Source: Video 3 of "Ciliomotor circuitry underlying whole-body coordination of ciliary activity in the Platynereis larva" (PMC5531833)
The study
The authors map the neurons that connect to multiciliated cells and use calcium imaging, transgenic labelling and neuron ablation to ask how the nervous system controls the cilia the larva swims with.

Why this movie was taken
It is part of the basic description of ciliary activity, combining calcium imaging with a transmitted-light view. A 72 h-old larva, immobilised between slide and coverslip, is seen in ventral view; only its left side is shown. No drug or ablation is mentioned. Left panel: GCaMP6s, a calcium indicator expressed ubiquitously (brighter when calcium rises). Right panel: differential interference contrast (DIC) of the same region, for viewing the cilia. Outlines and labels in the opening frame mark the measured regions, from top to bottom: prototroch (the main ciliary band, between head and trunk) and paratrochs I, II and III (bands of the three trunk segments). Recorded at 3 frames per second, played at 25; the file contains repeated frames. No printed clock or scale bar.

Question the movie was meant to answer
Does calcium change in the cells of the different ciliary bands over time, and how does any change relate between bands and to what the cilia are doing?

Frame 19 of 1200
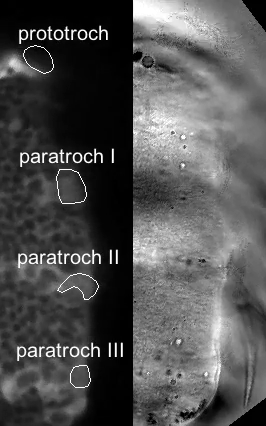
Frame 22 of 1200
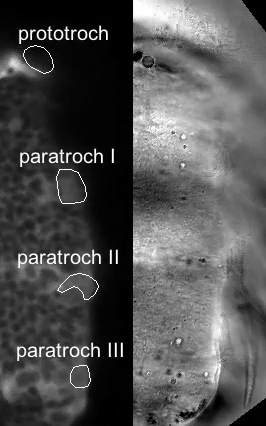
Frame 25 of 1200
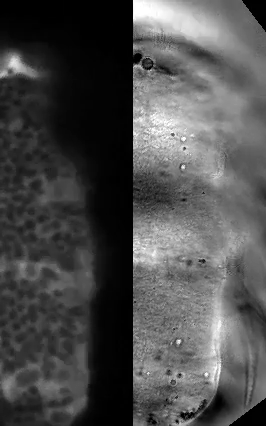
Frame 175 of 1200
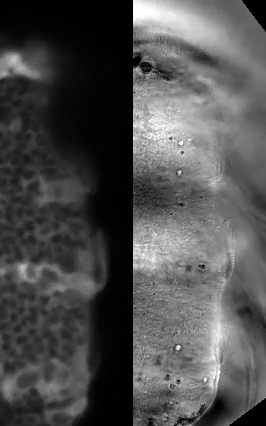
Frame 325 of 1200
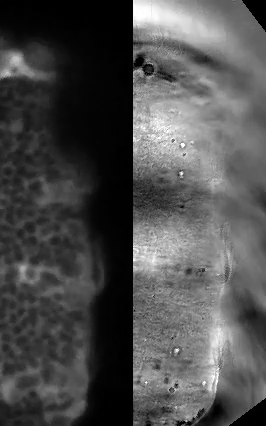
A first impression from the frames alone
Cilia restart as calcium begins to fall, so the same calcium level goes with arrest or beating depending on direction. Seen: release begins while the bands are still bright (frames 19, 343, 479, 1061), and arrest begins while they are still dim (frame 325). From the earlier analysis, at matched intermediate prototroch signal the cilia look still in about 56-70% of rising frames and only 3-6% of falling frames. Bulk calcium level therefore does not set the beat. Other work on this larva already links closure to the rate of calcium change (PMC7017327), so the relation is not new; its mechanism is open. Inference: the cilia may follow calcium entry or a local pool near the axoneme that clears before the cell body. Slow GCaMP6s decay could produce much of the same loop.

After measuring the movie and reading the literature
Worm cilia restart while calcium is still high
In this worm larva, swimming cilia stop just as calcium starts to rise and restart near its peak, as the source paper already reports; in one of the two larvae tested here, cilia also stayed shut during flat, high calcium, so the paper's "rate of change" rule may be incomplete.

No experiment in this material tests the cause: there is no voltage record, fast indicator or clamped calcium. What follows is timing in two larvae, scored on prototroch cilia only.

The larva's cilia stop and start while calcium in the ciliated cells rises and falls about every 15 s. The observation holds. At matched intermediate calcium, prototroch cilia were still in 71% of 98 rising frames and none of 79 falling frames. They kept beating until calcium had barely begun to rise (0.08 of range, 11 arrests) and resumed near its top (0.76, 20 releases). Movie 4, a second larva, repeats it: 0.05 and 0.69 with nine events each.

It is not new. The source paper says that cilia follow the time derivative of calcium, not its level, and Figure 1H plots it. A review repeats it. Figure 7 and its supplement 2 show prototroch calcium with arrests too coarsely to add anything.

The re-analysis adds one narrow point. In Movie 4, 7 of 12 arrests continued through high calcium that had stopped rising, and 12 of 14 flat-high windows were wholly still, whereas flat low calcium went with beating (2% still of 133 frames). A strict slope rule does not predict that. Level plus slope predicts Movie 4 with AUC 0.98 using a time constant fitted on the main movie, against 0.925 for the best lagged slope.

The main movie does not confirm it. Only 4 of 36 arrests contained such a plateau, 35 of 36 ended at or within a frame of their peak, and 45 of 51 flat-high windows were mixed. Slope with a lag does nearly as well there (0.898 against about 0.92), and one time constant does not close the loop in both larvae. The plateau point is therefore a one-larva result.

The economical inference is that cilia follow the spike-driven entry already known to coincide with arrests, with the image showing its smeared trail. How much of the smear is slow GCaMP6s is unknown.

The first reader's idea that calcium near the axoneme clears first gets no visible support: averaged over 19 releases, the ciliary zone glows most in the first beating frame and then fades. But it fades faster than the soma, one first-beat frame of 17 was dark, and cilia move through the zone, so this stays undecided.

A fast indicator with voltage recording, or calcium held high by uncaging, would settle what the cilia read.

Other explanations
(a) Cilia read d[Ca]/dt (authors). For: Fig. 1H inset timing; 35 of 36 main-movie arrests; lagged slope AUC 0.898. Against: 7 of 12 Movie 4 arrests hold through 3+ steps without net rise; 12 of 14 flat-high windows all still there, while flat low frames were still in 2% of 133. As a strict rule about 20%; a slope-plus-level or adapting sensor cannot be told from the drive reading.
(b) Loop made wholly by slow GCaMP6s, with true calcium level setting the cilia. Not excluded; about 30% and overlapping with the best reading. I found no GCaMP6s off-rate in the passage read; GCaMP6f half-time is 0.29 s at 20 C. Signal in moving cilia faded faster (tau 0.6-1.2 s) than soma (1.9-2.5 s; 17 releases), but cilia move in and out of the zone.
(c) Calcium near the axoneme clears before the soma (first reader). Mean ciliary-zone signal is highest in the first beating frame (11.4, then 6.9, 3.9, 1.8; 19 releases; examples at 339-341, 475-477, 631-635). No visible clearance before restart. Against my reading: the zone fades faster than soma afterwards, one of 17 first-beat frames was not bright, arrested cilia lie outside the zone so the comparison with arrest is geometric, and indicator lag could hide clearance. About 15%; undecided.
(d) Drift, focus or overlying cilia. Registered, cell-body ROI, second larva agrees; <5%.

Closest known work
PMC5531833 (source, passages opened): the same result, stated and plotted. What is left: arrests through flat-high calcium in Movie 4, which its text does not discuss although Fig. 1H shows them.
PMC7017327 (passages opened): review repeating that rate of change, not absolute level, triggers closure, citing the source.
PMC4182423 (passages opened): prototroch spikes coincide with arrests; no calcium-loop analysis in the passages read.
PMC3307702 (Alvarez 2012; not available; known through citations): calcium rate of change in sperm.
PMC4714969 (abstract only): cytoplasmic calcium equilibrates rapidly into mammalian motile cilia.
PMC5138832 (passages opened): slow GCaMPs distort calcium time courses.
PMC5498132 (opened): no match on calcium or arrest.

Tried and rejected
Drift and background (registered, flat). Repeated frames (none among kept). 1/3 s spacing for kept frames (rejected). Paratroch ciliary state (too noisy). Movie 9 (no DIC). My earlier frame-wise plateau test in the main movie (63% of 109 high flat frames against 9% of 112 low) is withdrawn as evidence: those frames include peaks and mixed flicker, and the event count is only 4 of 36. My earlier claim that slope alone is no better than AUC 0.81 held only without a lag. Single open frames inside arrests: soma signal rose in 91% of the next steps (32 cases), which goes against a strict sign rule and equally against instant coupling to the drive; sampling too coarse to interpret.

